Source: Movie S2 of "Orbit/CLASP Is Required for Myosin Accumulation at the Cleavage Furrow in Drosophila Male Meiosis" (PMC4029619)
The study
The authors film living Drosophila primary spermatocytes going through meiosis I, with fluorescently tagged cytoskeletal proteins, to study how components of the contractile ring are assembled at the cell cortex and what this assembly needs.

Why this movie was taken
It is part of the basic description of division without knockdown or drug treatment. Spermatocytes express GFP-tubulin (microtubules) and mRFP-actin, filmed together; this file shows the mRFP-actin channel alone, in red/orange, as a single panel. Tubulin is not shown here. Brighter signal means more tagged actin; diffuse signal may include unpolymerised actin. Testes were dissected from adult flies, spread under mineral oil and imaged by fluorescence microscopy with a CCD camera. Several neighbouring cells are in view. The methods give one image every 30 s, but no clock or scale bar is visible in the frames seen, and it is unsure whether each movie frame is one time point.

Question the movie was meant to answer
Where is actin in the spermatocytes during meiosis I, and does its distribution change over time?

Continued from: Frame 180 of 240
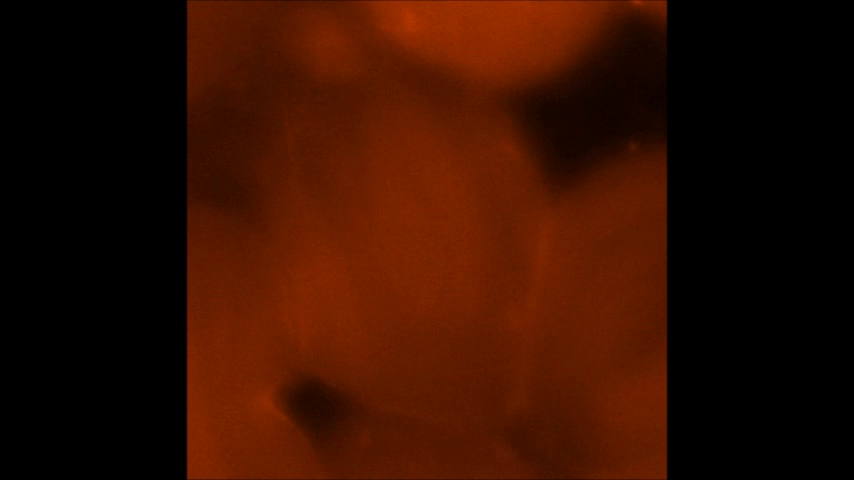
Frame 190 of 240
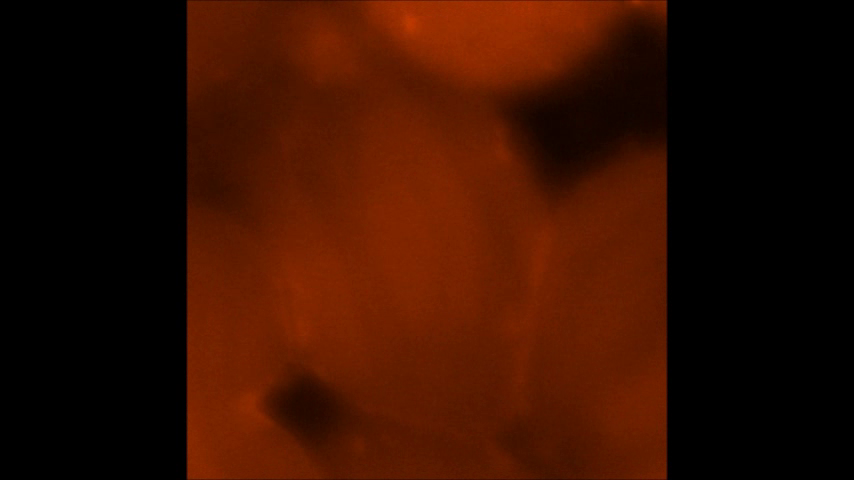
The lower-left spermatocyte now shows a clear furrow on one side. Its margin beside the lower gap is drawn further inward, and a small actin-rich spot stays just ahead of the gap's advancing tip. The tip moves far more than the border between the central and right-hand cells, so group drift does not explain it. Rho-driven filament assembly with myosin contraction could pull a membrane in this way, and Movie S1 shows this cell's central-spindle bundles bowing where the furrow enters. The cell's opposite flank lies outside the field, so only one side of its ring can be judged.

Actin also returns to its contact with the central cell as a short, narrow line that sharpens from mid-interval. The recovery shows that the earlier loss there was probably largely focus rather than depolymerisation. On the central cell's free flank, the actin point I dismissed as too brief persists and becomes a little thicker, so local cortical assembly is likely there: the point lies near the middle of the fully elongated anaphase spindle. The flank is only slightly hollowed, so no complete ring is established.

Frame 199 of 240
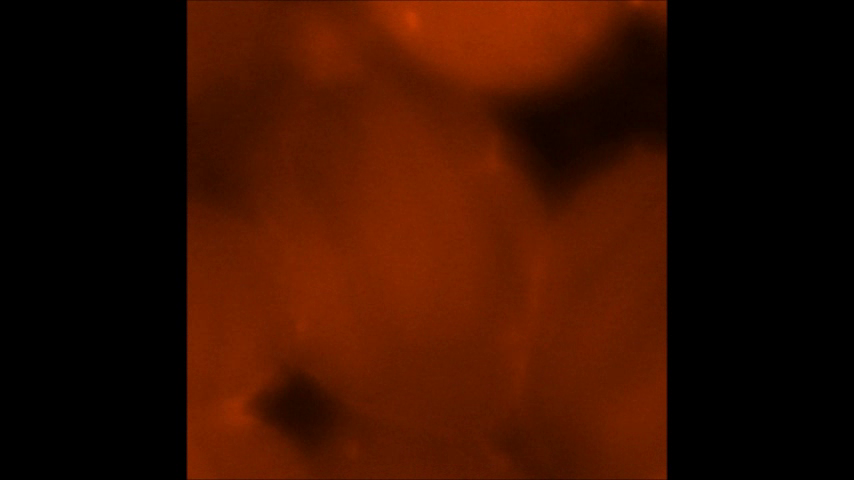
The lower-left spermatocyte continues to draw in its furrow beside the lower gap. The gap's tip pushes steadily further into this cell, and the actin-rich spot stays directly ahead of it, becoming broader and somewhat brighter. The border between the central and right-hand cells hardly moves, so drift explains little of this advance. Actin that persists and builds up at a moving membrane tip fits filaments assembling while myosin contracts them, and this cell's bundles bend inward around the same site in Movie S1. The gap becomes diamond-shaped as its tip opens between the two halves of the dividing cell.

The central cell's free flank gives similar but weaker evidence. Its actin point persists, spreads slightly and shifts inward while the top cell stays nearly still, which would suit one side of an early equatorial ring. Actin on the opposite contact, with the lower-left cell, fades mid-interval and returns only as a small point, most likely through focus.

The right-hand cell now shows faint, slanting dim streaks in its diffuse actin. Long microtubule bundles span it in Movie S1, so it has entered anaphase later than its two neighbours. A complete ring is still not shown.

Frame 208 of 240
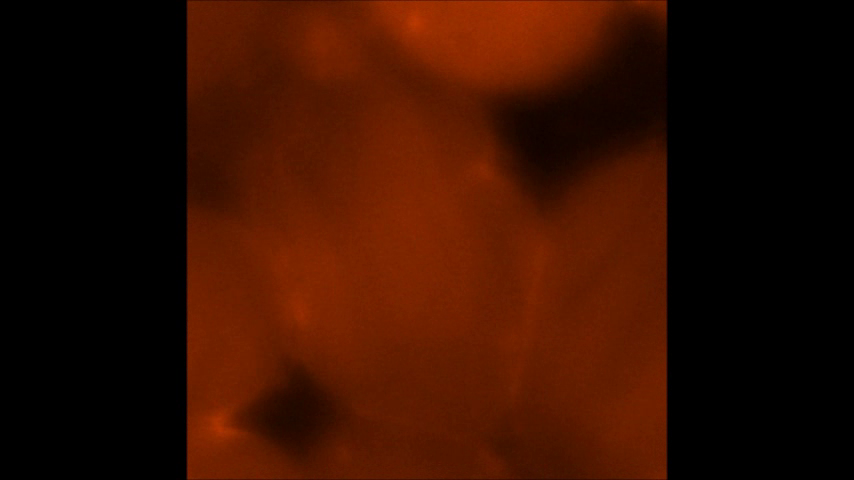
The central spermatocyte now gives its best evidence for an equatorial ring. Its free-flank actin point becomes more compact and shifts inward while the top cell hardly moves, and actin on the opposite flank, against the lower-left cell, strengthens abruptly mid-interval and then persists. The two spots face each other across the spindle: the line between them passes close to the midpoint between the poles in Movie S1, as expected where an optical section cuts a ring twice. Earlier focus-related flicker on that contact, and the neighbour's own cortex, keep this only probable. The dim band beside the spindle zone fades.

The lower-left cell's furrow also advances. The gap's tip narrows and pushes further in, and the actin ahead of it condenses into a smaller, brighter spot, most sharply at the end. Filaments being gathered by myosin as new ones assemble would explain this, but better focus may add to the brightness. The other side of this cell's ring lies outside the field.

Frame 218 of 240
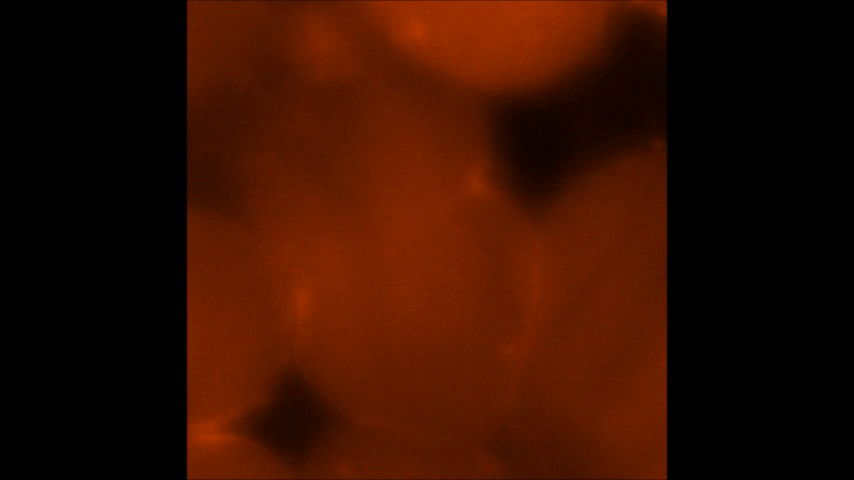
The central spermatocyte's presumed ring is probably constricting. Its two equatorial actin spots move closer together, by roughly a tenth of their separation, and shared drift cannot explain that. The spot against the lower-left cell moves inward against the group's drift, while much of the free-flank spot's movement matches it. Both spots become more compact and brighter, as expected if myosin gathers filaments while new ones assemble. The sharpest brightening comes in one step that also brightens a small actin point on the border with the right-hand cell, so focus contributes. The free flank hollows slightly, and the cell is far from cleaved.

The lower-left cell's furrow changes shape more than it deepens: the dark tip of the gap hardly advances, while the actin ahead of it stretches into a bright streak running further inward. This could be actin along closely apposed furrow membranes or a ring seen obliquely. Only this side of the cell's ring is in view.

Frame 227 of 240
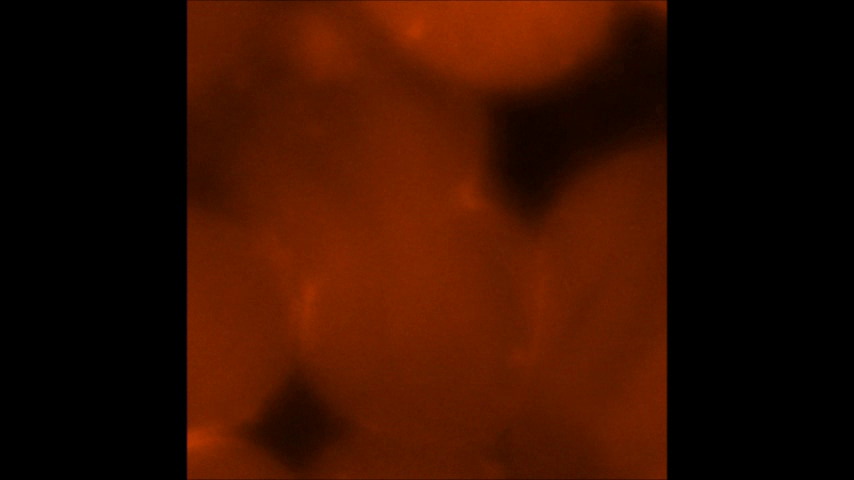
The central spermatocyte probably continues to constrict its ring. The two equatorial actin spots approach each other by about a further tenth of their separation, in two steps in the same direction. Measured against the line joining the spindle poles in Movie S1, both flanks move inward, the contacted one slightly more. Continued approach across two intervals makes myosin-driven closure more likely than a focus change, and the free flank is clearly more hollowed.

The spot against the lower-left cell stays bright and draws out into a longer streak, with a faint actin line leading to it from above. The border now appears to bend into the central cell there, as a furrow would require, though the lower-left cell's cortex may contribute. On the free flank, microtubule bundles converge toward the actin spot; in these cells peripheral and interior bundles are known to coalesce as the furrow moves in [PMC8870657].

The lower-left cell's actin streak shortens to a spot deeper inside it, away from the gap and against the drift. This fits continued ingression, but the spot is leaving the field. Neither cell has cleaved.

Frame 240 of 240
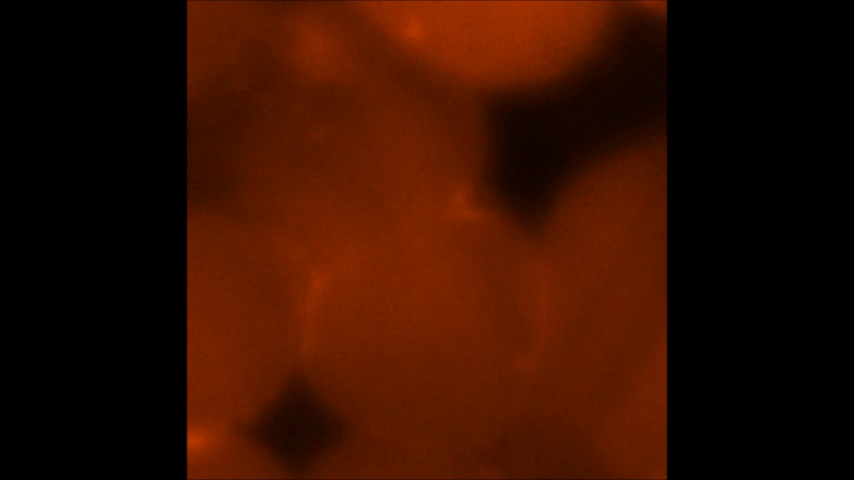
The central spermatocyte probably keeps closing its ring, and the movie ends with the furrow only partly drawn in. Its two equatorial actin spots come closer by roughly a further tenth of their separation. The one facing the lower-left cell does most of this, moving inward and along the border, against the group's slight downward drift.

Actin there changes from a streak to a compact spot with faint lines fanning out, most clearly from mid-interval: one down the border and others toward the upper left and upper right. The free-flank spot likewise becomes a small wedge late on, with one arm reaching toward the gap, where the flank is now plainly indented. Cortical actin lining the two folded sides of a furrow, with the ring at its tip, would look like this, although the neighbour's cortex may supply some lines. The spindle's microtubule bundles gather at the free-flank wedge in Movie S1, as expected of a furrow closing on a central spindle.

The lower-left cell's spot becomes more compact at the field's edge, consistent with continued gathering of filaments. Across the movie, actin thus shifts from mostly diffuse and weakly cortical to equatorial accumulation, but neither cell separates in view.

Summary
Dividing spermatocytes are known to use spindle cues and local Rho activity to recruit formin-built actin and myosin to the equator. There the ring draws in the membrane. The 240 frames hold about 53 distinct images, each repeated four or five times; at one image per 30 s they span about 26 min. GFP-tubulin in the same cells (Movie S1) gives the spindle stage.

At the start the central and lower-left cells already have bipolar spindles. mRFP-actin is mostly diffuse, brightest between the poles, with thin, intermittent cortical lines. Dim streaks then appear where anaphase microtubule bundles form: in the lower-left cell from about 60, the central cell from about 95 and the right-hand cell from about 190. The central cell's actin-rich zone lengthens by about a third (90–137), and its pole-to-pole distance by about two-fifths (90–190).

From about 157, actin persists at an advancing indentation of the lower-left cell, its furrow. The central cell's free-flank spot persists from about 180 and is paired with an opposite spot by 208. The two spots then approach steadily, by more than a quarter by 240, with wedge-like actin at the folded membrane. This fits myosin-driven ring closure, though myosin is not imaged. Neither cell finishes cleaving in view.

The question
The movie answers this partly. Before and during early anaphase, actin is mainly diffuse in the cytoplasm and spindle interior, probably including unpolymerised protein, with a weak cortical layer (frames 1, 74, 138). It then gathers at equatorial sites as furrows form: in the lower-left cell from about 157, and in the central cell as facing, approaching spots (208–240). The diffuse signal remains substantial throughout.

The flickering line between the lower-left and central cells, including its patch at 171, is not reliable ring assembly on its own, because focus and touching cortices change it. Only one side of the lower-left ring is in view, and no ring is followed to completion. The exact onset of recruitment, and whether actin is newly assembled or moved there, remain unresolved.

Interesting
1. Neighbouring cells are out of step, yet the delay from anaphase to equatorial actin looks similar. The lower-left cell enters anaphase first, the central cell a few minutes later and the right-hand cell last, with no furrow by the end. In both furrowing cells actin becomes persistent at the equator about ten minutes after anaphase signs, if images are 30 s apart. I am confident of the order, less of the delay, because focus affects when actin is first seen. Spermatocyte clusters normally divide in synchrony [PMC8870657], so this may be a gradient within one cyst or separate cysts. Chromosome and cyst markers would test it.

2. Dim bands border and divide the actin-rich interior as anaphase begins. They follow microtubule bundles in Movie S1, and mitochondria are known to line up along these microtubules outside membrane layers around the spindle [PMC8870657]. I am fairly sure the bands are real and spindle-linked, less sure whether organelles or microtubules exclude the actin. Co-imaging ER, mitochondria and an inert soluble marker would tell.

3. The two flanks of the central cell may ingress unevenly. The free-flank spot persists earlier, but from about 203 the flank touching the lower-left cell moves further toward the line joining the poles. The neighbour, itself rounding as it divides, could push on that side or contribute its own actin. My confidence is low, given drift and focus changes. Comparing isolated and touching cells in z-stacks, with myosin tagged and actin labelled in only one neighbour, would test this.

